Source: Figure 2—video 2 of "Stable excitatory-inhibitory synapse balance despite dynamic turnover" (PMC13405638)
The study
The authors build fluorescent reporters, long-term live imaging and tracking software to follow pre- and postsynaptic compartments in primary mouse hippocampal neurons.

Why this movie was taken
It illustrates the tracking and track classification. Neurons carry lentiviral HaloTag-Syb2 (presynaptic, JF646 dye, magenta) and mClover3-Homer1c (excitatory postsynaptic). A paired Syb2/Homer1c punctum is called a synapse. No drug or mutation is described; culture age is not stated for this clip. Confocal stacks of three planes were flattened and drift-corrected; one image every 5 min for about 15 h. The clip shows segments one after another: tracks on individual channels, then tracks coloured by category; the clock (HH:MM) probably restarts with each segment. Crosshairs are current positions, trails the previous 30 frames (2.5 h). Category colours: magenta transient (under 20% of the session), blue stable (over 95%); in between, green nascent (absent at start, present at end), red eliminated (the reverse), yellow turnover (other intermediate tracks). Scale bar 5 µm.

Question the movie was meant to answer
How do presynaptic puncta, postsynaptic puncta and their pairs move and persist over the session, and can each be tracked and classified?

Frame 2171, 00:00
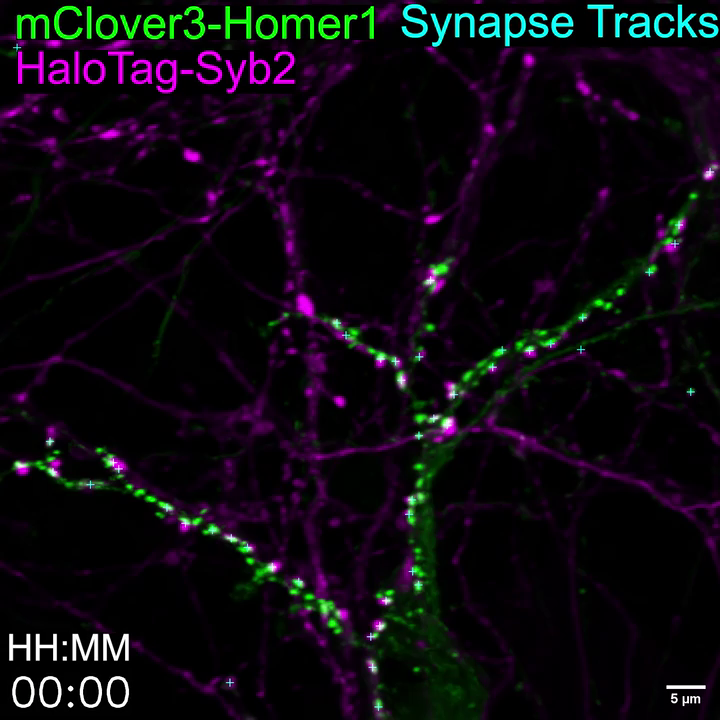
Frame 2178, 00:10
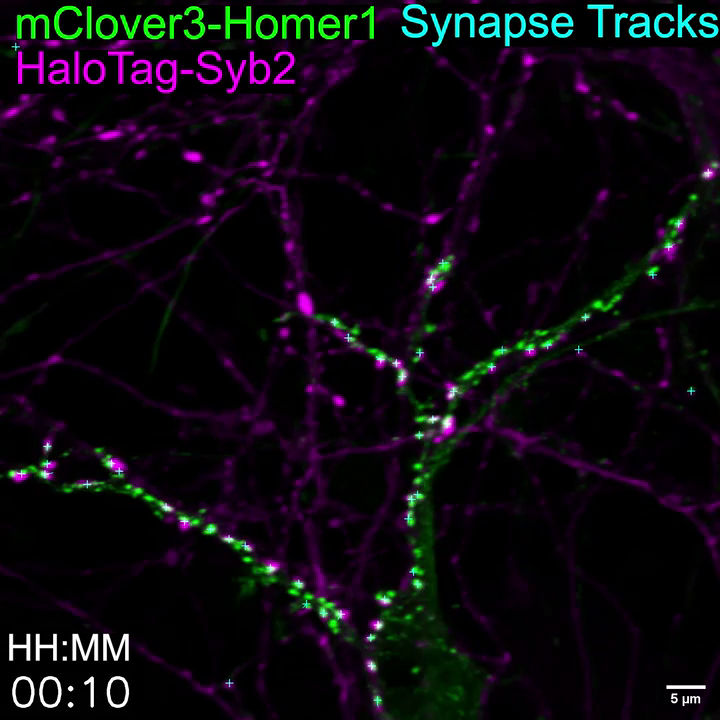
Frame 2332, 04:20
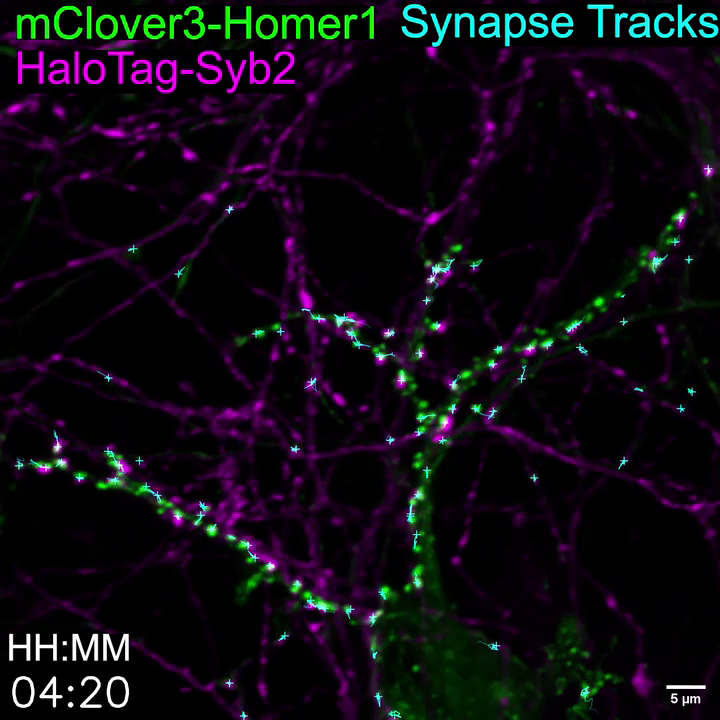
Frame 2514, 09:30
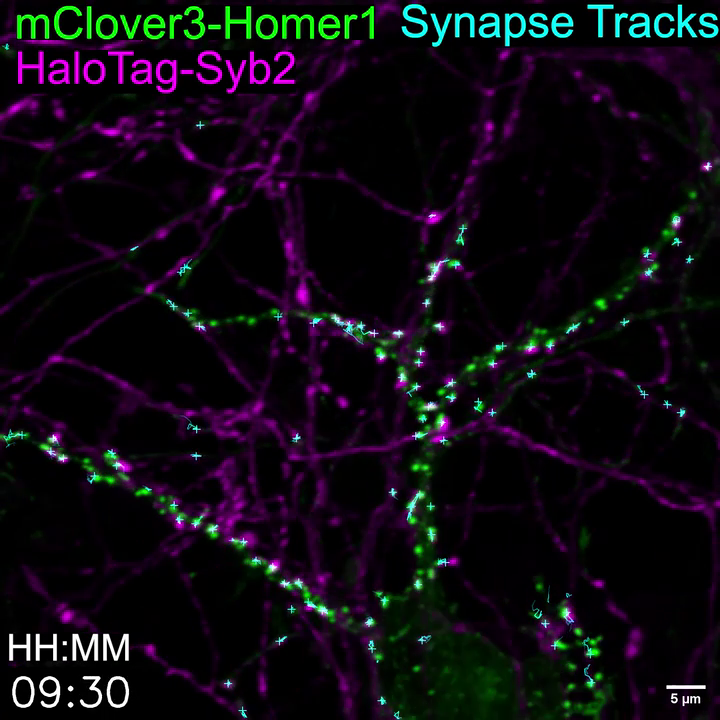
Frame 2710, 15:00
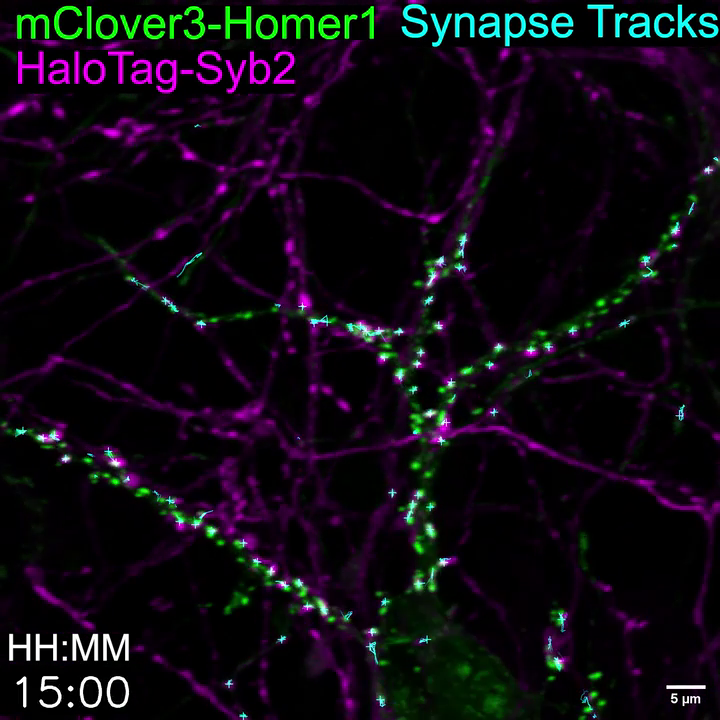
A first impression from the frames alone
A trunk protrusion reaches a waiting Syb2 bead and a scaffold appears there. Seen (notes): a thin process leaves the trunk at about 05:30, Homer1c gathers against the bead and the pair is marked by 05:40, with a bright scaffold by 06:00. The off-shaft pair remains at 15:00. The order places Syb2 before Homer1c, and accumulation within about 10-30 min looks fast. Inference: a bouton may capture a protrusion and seed the scaffold. Delivery of preassembled Homer1c in the protrusion is an alternative.

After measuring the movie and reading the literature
Synapse forms beside, not on, a waiting bead
In one recorded case, postsynaptic scaffold appeared next to a long-resting axonal bead within about ten minutes of a faint bridge to the nerve cell trunk, and from 20-30 minutes later a second presynaptic spot often lay closer to the scaffold than the bead did; what caused this is untested.

First, what could not be tested: this clip has no z-sections, dendrite fill, active-zone marker or perturbation, so contact, capture and cause remain untested. The count is one event in one movie, and the other movie searched gave no valid test because the detector failed its positive control.

The reported sequence is there. A Syb2 bead holds its place for hours. A faint green wisp links it to the trunk at 05:30. Homer1c and pair tracks are absent at 05:25 and present at 05:35, and the nascent pair is still there at 14:45.

The reading changes on measurement. Homer1c lies 1.15 um from the bead at 05:40 and a median 1.69 um from it later. The tracker accepts anything below 2 um, and the paper's own pairs have a median of 0.61 um, so the first pair mark shows proximity only. A second Syb2 spot passes a two-spot fit in 0 of 14 samples to 05:30 and 34 of 53 from 06:00. Homer1c is closer to it in 30 of 30 measurable samples, median 0.61 um, although the fit confines that spot to the trunk side. So the bead came first, but the Syb2 nearest the scaffold appeared after the scaffold.

Several measurements weaken a capture story. A Syb2 strand jumps along the trunk edge at 05:40, from 5.8 +/- 2.2 to 33.8, with weak signal already at 05:10, and a second nascent synapse lies on it by 05:45. The trunk edge bulges at 05:00-05:20, lifting green in the gap window before the wisp. Axon signal above the bead falls and below it rises threefold, while three features further away do not change. Global sharpness is flat, but in a flattened three-plane image a local height change or axonal transport remains possible. Homer1c later drifts back to the trunk edge, and the second spot is unresolved in 19 of 53 samples.

Syb2-first is ordinary in this movie: 15 of 46 recovered nascent synapses had only Syb2 nearby beforehand and 6 only Homer1c, with Syb2 puncta much more numerous.

The paper plots nascent synapses and shows a growth cone reaching Homer1c in Fig 1K, but I found no description of this event. The nearest paper opened, PMC3103415, describes vesicle packets pausing at predefined sites. What is left is one two-colour example of a known kind.

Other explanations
Rivals overlap and are not exclusive.
1. New Syb2 axon or branch arriving on the trunk edge drove the synapse, bead incidental (about 35%). For: strand jumps at 05:40, with weak signal from 05:10; a second nascent pair sits on it at 05:45. Against: the kymograph shows a packet extending from the bead side at 06:00-06:20.
2. Local vertical movement in the flattened three-plane image (about 30%, raised from 20%). For: trunk edge bulges at 05:00-05:20; axon signal above the bead falls (119 to 73 and 156 to 123) and below it rises (30 to 91), while three features further away stay level (147 to 150, 177 to 172, 15 to 13). Transport within the axon could also do this. Against: global sharpness flat; site absent for 5.5 h and then persistent.
3. Preassembled Homer1c delivered by the process: cannot be separated at 10-min sampling.
4. Chance proximity pairing: may explain the first mark at 1.15 um; about 5% for the whole event.

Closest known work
Nearest opened: PMC3103415 (passages): vesicle-protein packets pause at predefined axonal sites that favour synapse formation, and presynaptic proteins assemble within minutes to hours of contact. Same: presynaptic cluster before a synapse. Differs: presynaptic labels only. Left as new: one two-colour example in which Homer1c appears beside the bead and a second Syb2 spot is later nearer to it.
PMC3049770 (opened, passages): stable dendritic filopodia associate with presynaptic clusters. Differs: retrospective staining, overexpression.
PMC2694798 (opened, passages): neuroligin-1 gathers in seconds to minutes after contact, PSD-95 more slowly. Differs: growth-cone contact, DIV4-6.
PMC4049477 (opened, passages): vesicle-protein sites vary over minutes to hours at contacts. Differs: mainly HEK-cell contacts.
PMC3197663 (opened, passages): live VAMP2 boutons with several spines. Differs: established contacts. 
Ziv and Smith 1996, Friedman 2000 and Sabo 2006 are cited there and were not opened.

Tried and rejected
- Whole-frame focus or splice artefact: rejected.
- Local height change: tested with nearby features and not excluded.
- First pair mark as proof of contact: rejected.
- 'Wisp precedes strand by one sample', from my first report: withdrawn, since strand signal rises weakly from 05:10.
- 0.15 um overlap at 06:10: withdrawn.
- General order: of 46 recovered nascent tracks in this movie, in the prior hour within 8 px, 15 Syb2 only, 6 Homer1c only, 15 both, 10 neither; shifted control 5.6, 4.7, 2.1, 33.5. At 6 px 16 vs 4, at 10 px 19 vs 5. Syb2 crosshairs are about three times as numerous, so no rule is claimed.
- First crosshair detector missed blue tracks; replaced.
- Fig 1-video 1 search failed its positive control.

